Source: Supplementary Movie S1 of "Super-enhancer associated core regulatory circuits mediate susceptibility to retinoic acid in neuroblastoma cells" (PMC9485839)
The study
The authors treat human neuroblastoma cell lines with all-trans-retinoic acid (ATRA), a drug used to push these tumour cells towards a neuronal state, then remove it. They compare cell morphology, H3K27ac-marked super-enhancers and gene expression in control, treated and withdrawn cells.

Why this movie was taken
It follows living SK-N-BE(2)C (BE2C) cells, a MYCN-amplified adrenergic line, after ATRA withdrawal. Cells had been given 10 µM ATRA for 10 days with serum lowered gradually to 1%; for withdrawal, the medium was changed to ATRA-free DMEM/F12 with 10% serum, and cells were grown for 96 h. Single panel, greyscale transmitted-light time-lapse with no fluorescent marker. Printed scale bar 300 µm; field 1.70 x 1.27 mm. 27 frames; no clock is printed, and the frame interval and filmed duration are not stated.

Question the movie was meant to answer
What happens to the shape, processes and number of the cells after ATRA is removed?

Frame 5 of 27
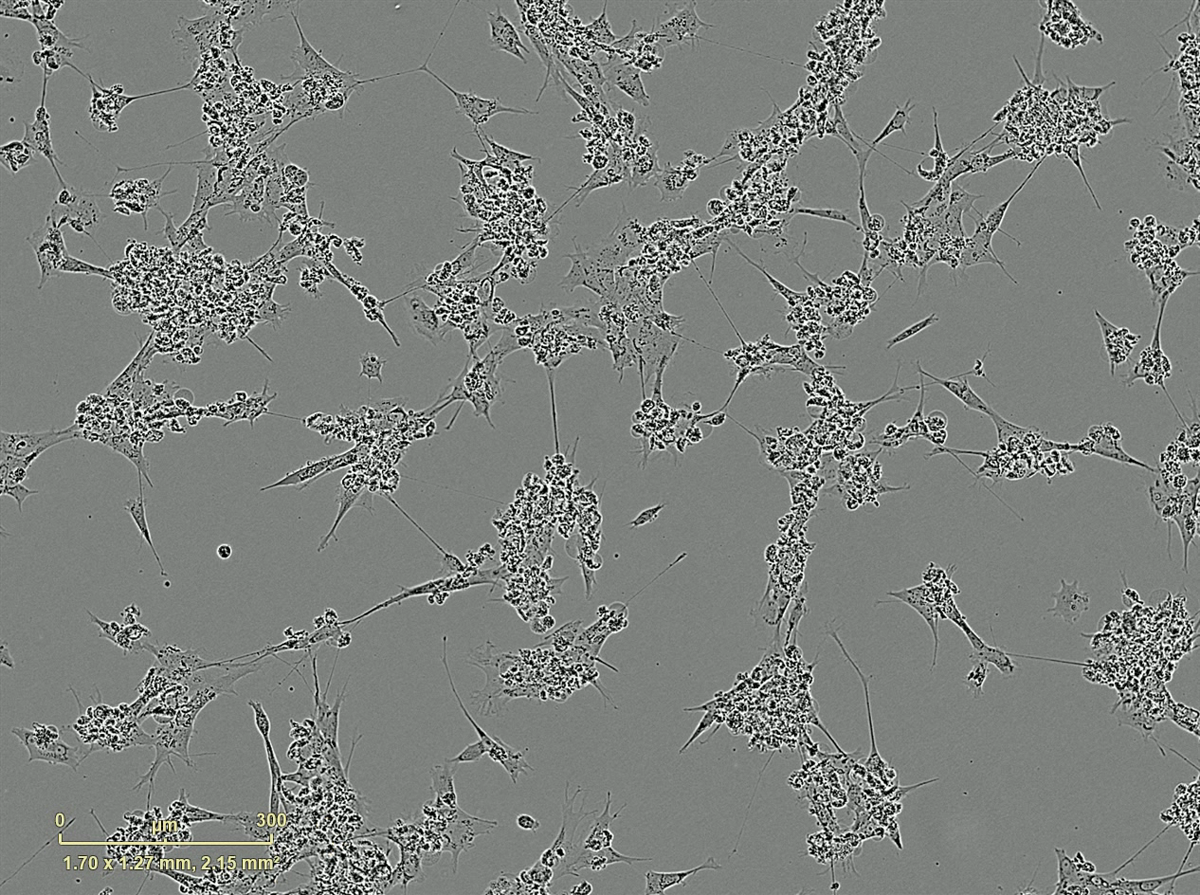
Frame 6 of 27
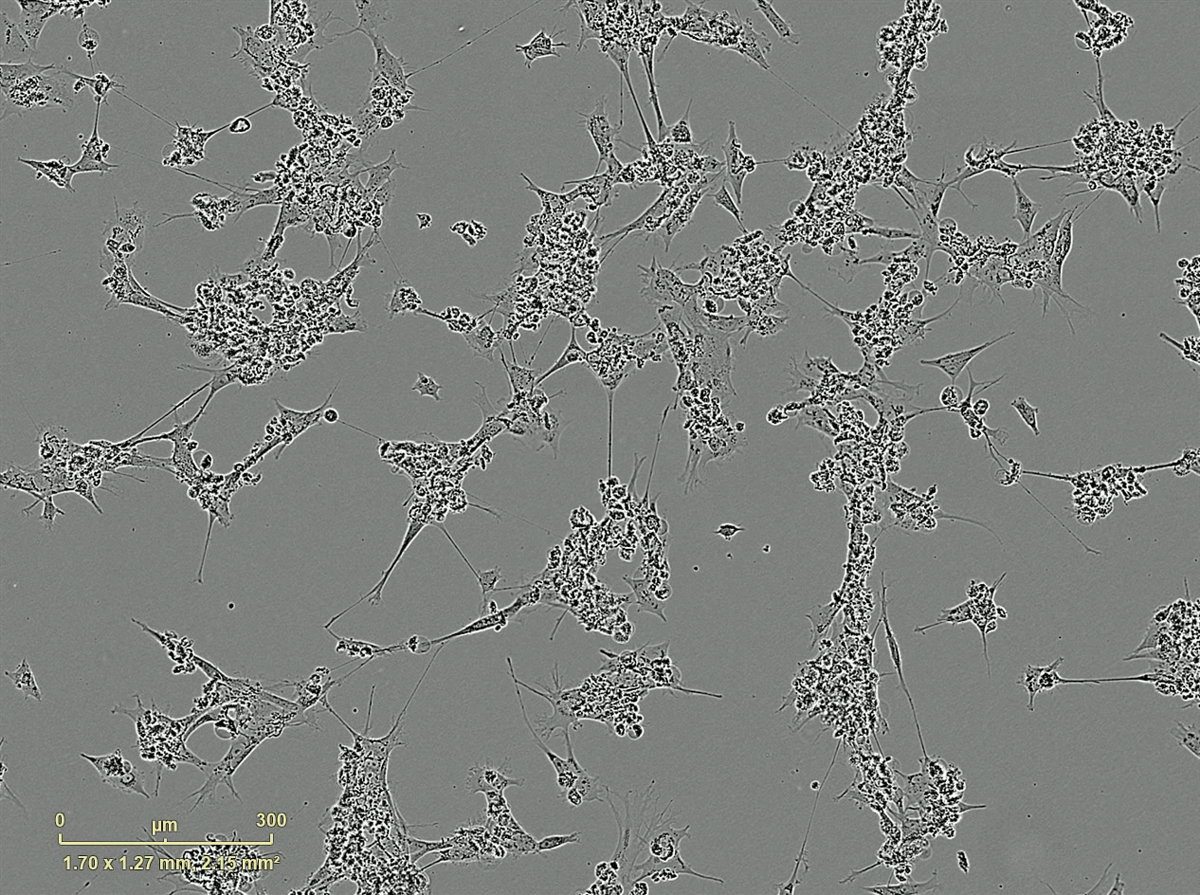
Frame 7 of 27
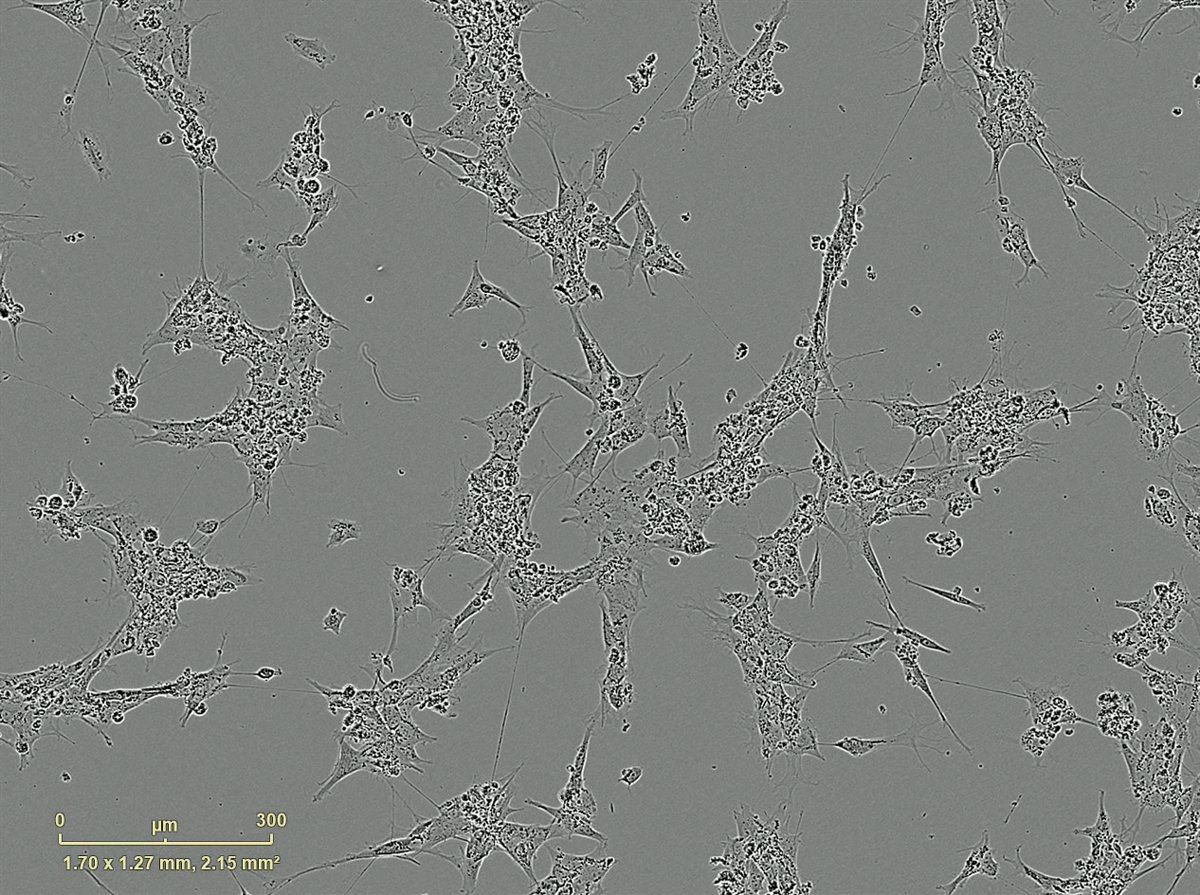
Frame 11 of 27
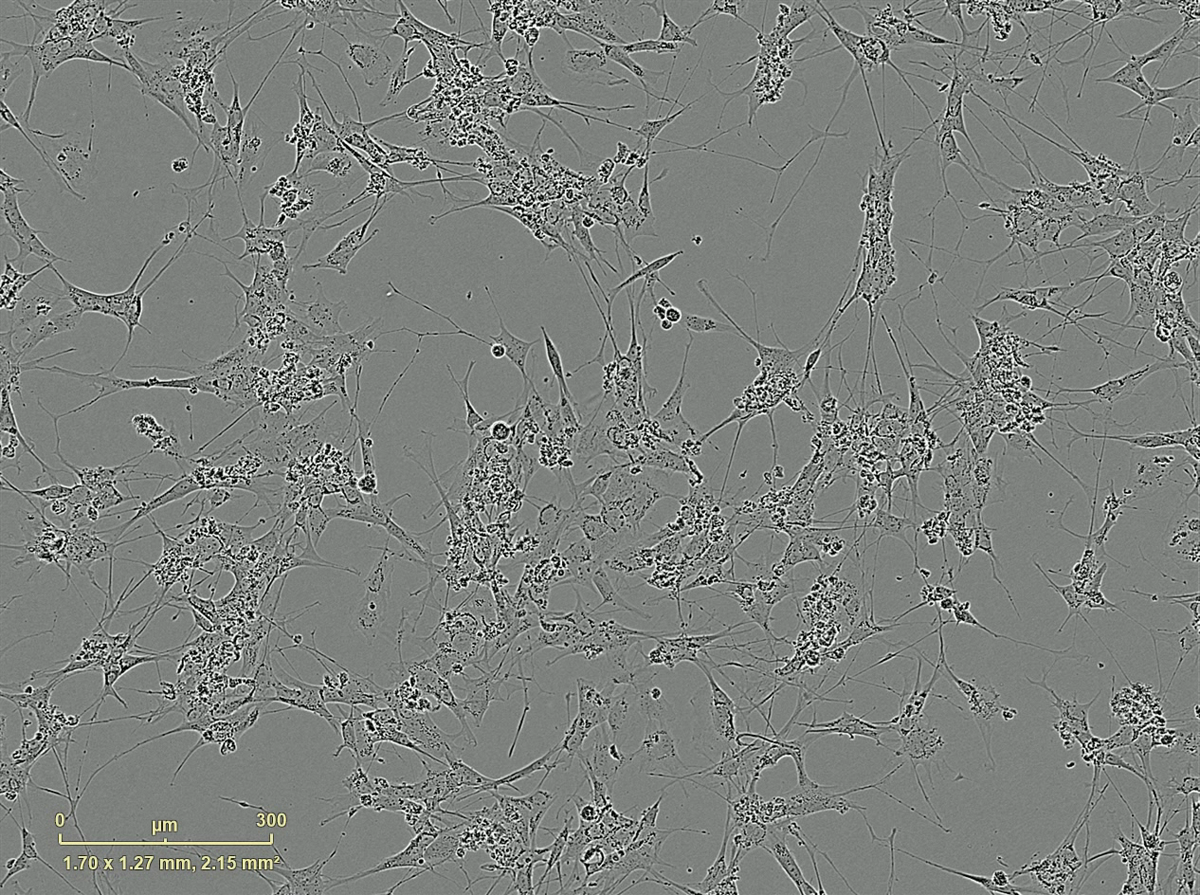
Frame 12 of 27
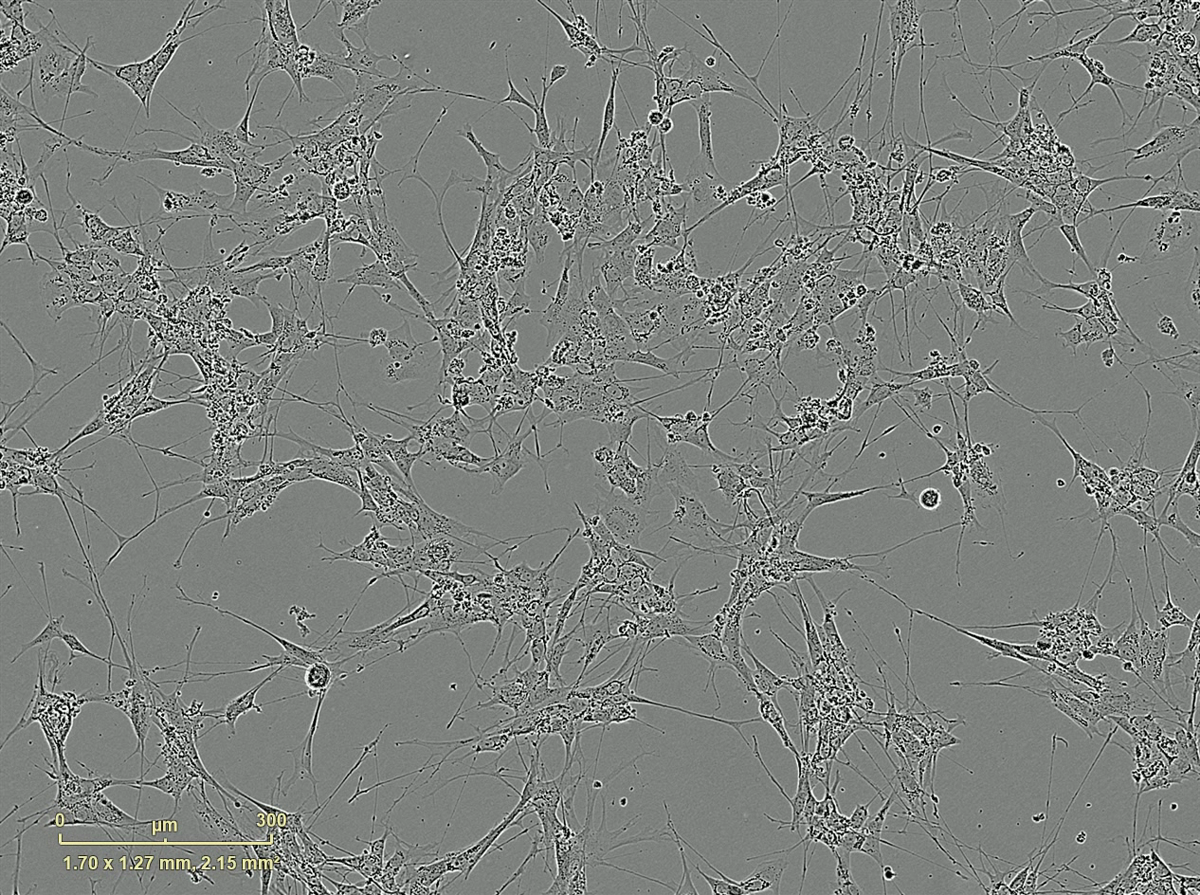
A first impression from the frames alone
Long curved and branched processes increase while cells spread after ATRA removal with serum return. Seen: within a nearly stationary field, clumps loosen into flat and spindle cells while fine, curved, sometimes free-ended processes, many over 100 µm, become more numerous. Established: serum lysophospholipids can retract neurites through RhoA, and loss of ATRA should remove a differentiation signal. Inference: spreading may release an outgrowth programme already set up by ATRA but mechanically hidden in the clumps, so withdrawal would reveal rather than erase the neurite-bearing shape. Alternatively clumps only hid existing processes, or some are trailing fibres of migrating cells.

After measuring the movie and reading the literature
Tumour cells gain thin processes after retinoic-acid removal
In one movie said to show neuroblastoma cells after retinoic-acid removal, clumped cells spread and thin processes on the bare surface become about three to four times denser, some of them newly grown; whether drug loss, serum or fresh medium is the cause was not tested.

What cannot be tested comes first. No frame is labelled as withdrawal, there is one BE2C movie, and ATRA loss, 10% serum and fresh medium arrive together. Cause and mechanism therefore stay open.

The source paper uses this movie to say that BE2C cells keep their differentiated shape. In frames 1-6 the cells draw into clumps joined by straight cords, and the covered fraction falls from 0.50 to 0.35 by frame 7. Between frames 6 and 7 the field jumps by about 240 px, as if the plate had been handled. Then the clumps loosen into flat and spindle cells. In an almost fixed field, detected process length per bare area rises from 1.0 (frame 7) to 4.4 mm per mm2 (frame 11). Depending on threshold, that is 2.7-3.6 times the highest earlier frame tested.

Several measurements temper this. The rise is 2.4-fold per cell-body area and 2.6-fold per perimeter, with a plateau over frames 9-11. The >50 um count climbs mainly in one step (8 to 28). Unbroken segments >100 um go only from 3 to 5, so 'many over 100 um' is unconfirmed, although the detector fragments processes. Strong injected lines are recovered equally, but faint ones better at frame 11 (0.42) than at 7 (0.24), a bias too small to explain the whole rise since frames 1 and 6 reach 0.35-0.36.

Are old processes merely uncovered? Not all: two followed processes advance or branch over substrate that was empty at frame 7, and new ones appear in three of three hand-chosen regions. These were picked by eye, so the share of uncovered processes or trailing fibres is unknown.

The first reader's cause is only partly supported. Coverage turns upward at frame 7, as cell number does at withdrawal in Supplementary Fig S1B, which makes withdrawal at 6/7 likely but inferred. Spreading and outgrowth begin in the same interval, so release by spreading is not shown. In Movie S2, SH-SY5Y cells contract, spread, and show a weaker, transient length rise (1.2 to 2.7) that barely passes their earlier level; their earlier medium differed. Maintained TUBB3/NES and the TUBB3 mesh favour neurites; the lower neuron module argues against deeper differentiation.

The source shows the end-point network without measuring growth. Zimmerman et al. report that the BE2C ATRA state decays over 6-12 days after washout (PMC8528416), leaving room for a persisting programme. New here is only this: in this movie, the 'maintained' shape includes newly grown processes. A factorial ATRA x serum test with sparse labelling would decide why.

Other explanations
1. Existing processes uncovered as clumps loosen: 15% as main cause. For: clumps loosen; largest step is 7-8. Against: 2 followed processes grew over bare substrate; rise survives perimeter and body-area normalisation. Two cases cannot set the share.
2. Trailing/retraction fibres of migrating cells: 15%. For: straight strands in frames 1-6 and S2 frame 3; cells move. Against: curved, branched, splayed free ends. Not excluded for unfollowed processes.
3. General refeed/serum response needing no ATRA priming: 15%. For: both lines spread, and S2 shows a weaker transient length rise. Against: the rise is larger and longer in BE2C; control BE2C panels lack such a mesh, but those cells were not given the same medium change.
4. Imaging/detection artefact as main cause: 5%. For: contrast changes at 6/7 and faint-line recall is 0.24 at frame 7 but 0.42 at 11. Against: strong-line recall is unchanged and frames 1/6 recall (0.35/0.36) with low length rules out most of it.
Timing (separate question): about 25% that withdrawal preceded frame 1 and 6/7 was a routine refresh (48 h refresh). Against: coverage falls over frames 1-7 whereas cell number rises after withdrawal.

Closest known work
Nearest: PMC9485839 (source, opened): same cells and movie; retention of shape after withdrawal. Left as new: a measured rise in process length and visible new growth in that movie, nothing about cause.
PMC8528416 (opened, passages): BE2C with 5 uM ATRA grow neurites and raise FN1 and beta3-tubulin; after washout the ATRA state is lost over 6-12 days. Same line and drug; no outgrowth after washout in passages read.
PMC3022612 (opened, passages): MYCN-knockdown neurites show no significant morphology change 3 days after doxycycline removal (authors cite shRNA persistence). Persistence, different trigger.
PMC12676116 (opened, passages): SK-N-BE(2)C with RA and palbociclib, ECM; no withdrawal seen.
PMC12553970 (opened): no withdrawal match.
PMC13429946, PMC3639069, PMC6282191 (abstracts only): RA/ECM or low-serum differentiation.
Untested memory lead: primed PC12 cells regrow neurites after replating.

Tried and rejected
Strong detection artefact (line injection), though a modest faint-line bias remains. Drift inside the window. More clump edge alone. Complete uncovering of old processes. A check overlap search gave no output; replaced by masked correlation. Frame interval cannot be fixed from jump spacing. Literature searches found no report of process gain after ATRA withdrawal; limited to titles and abstracts of one open archive. Not done: blind tracing of all processes, ordering of spreading and outgrowth within the 7-8 interval.

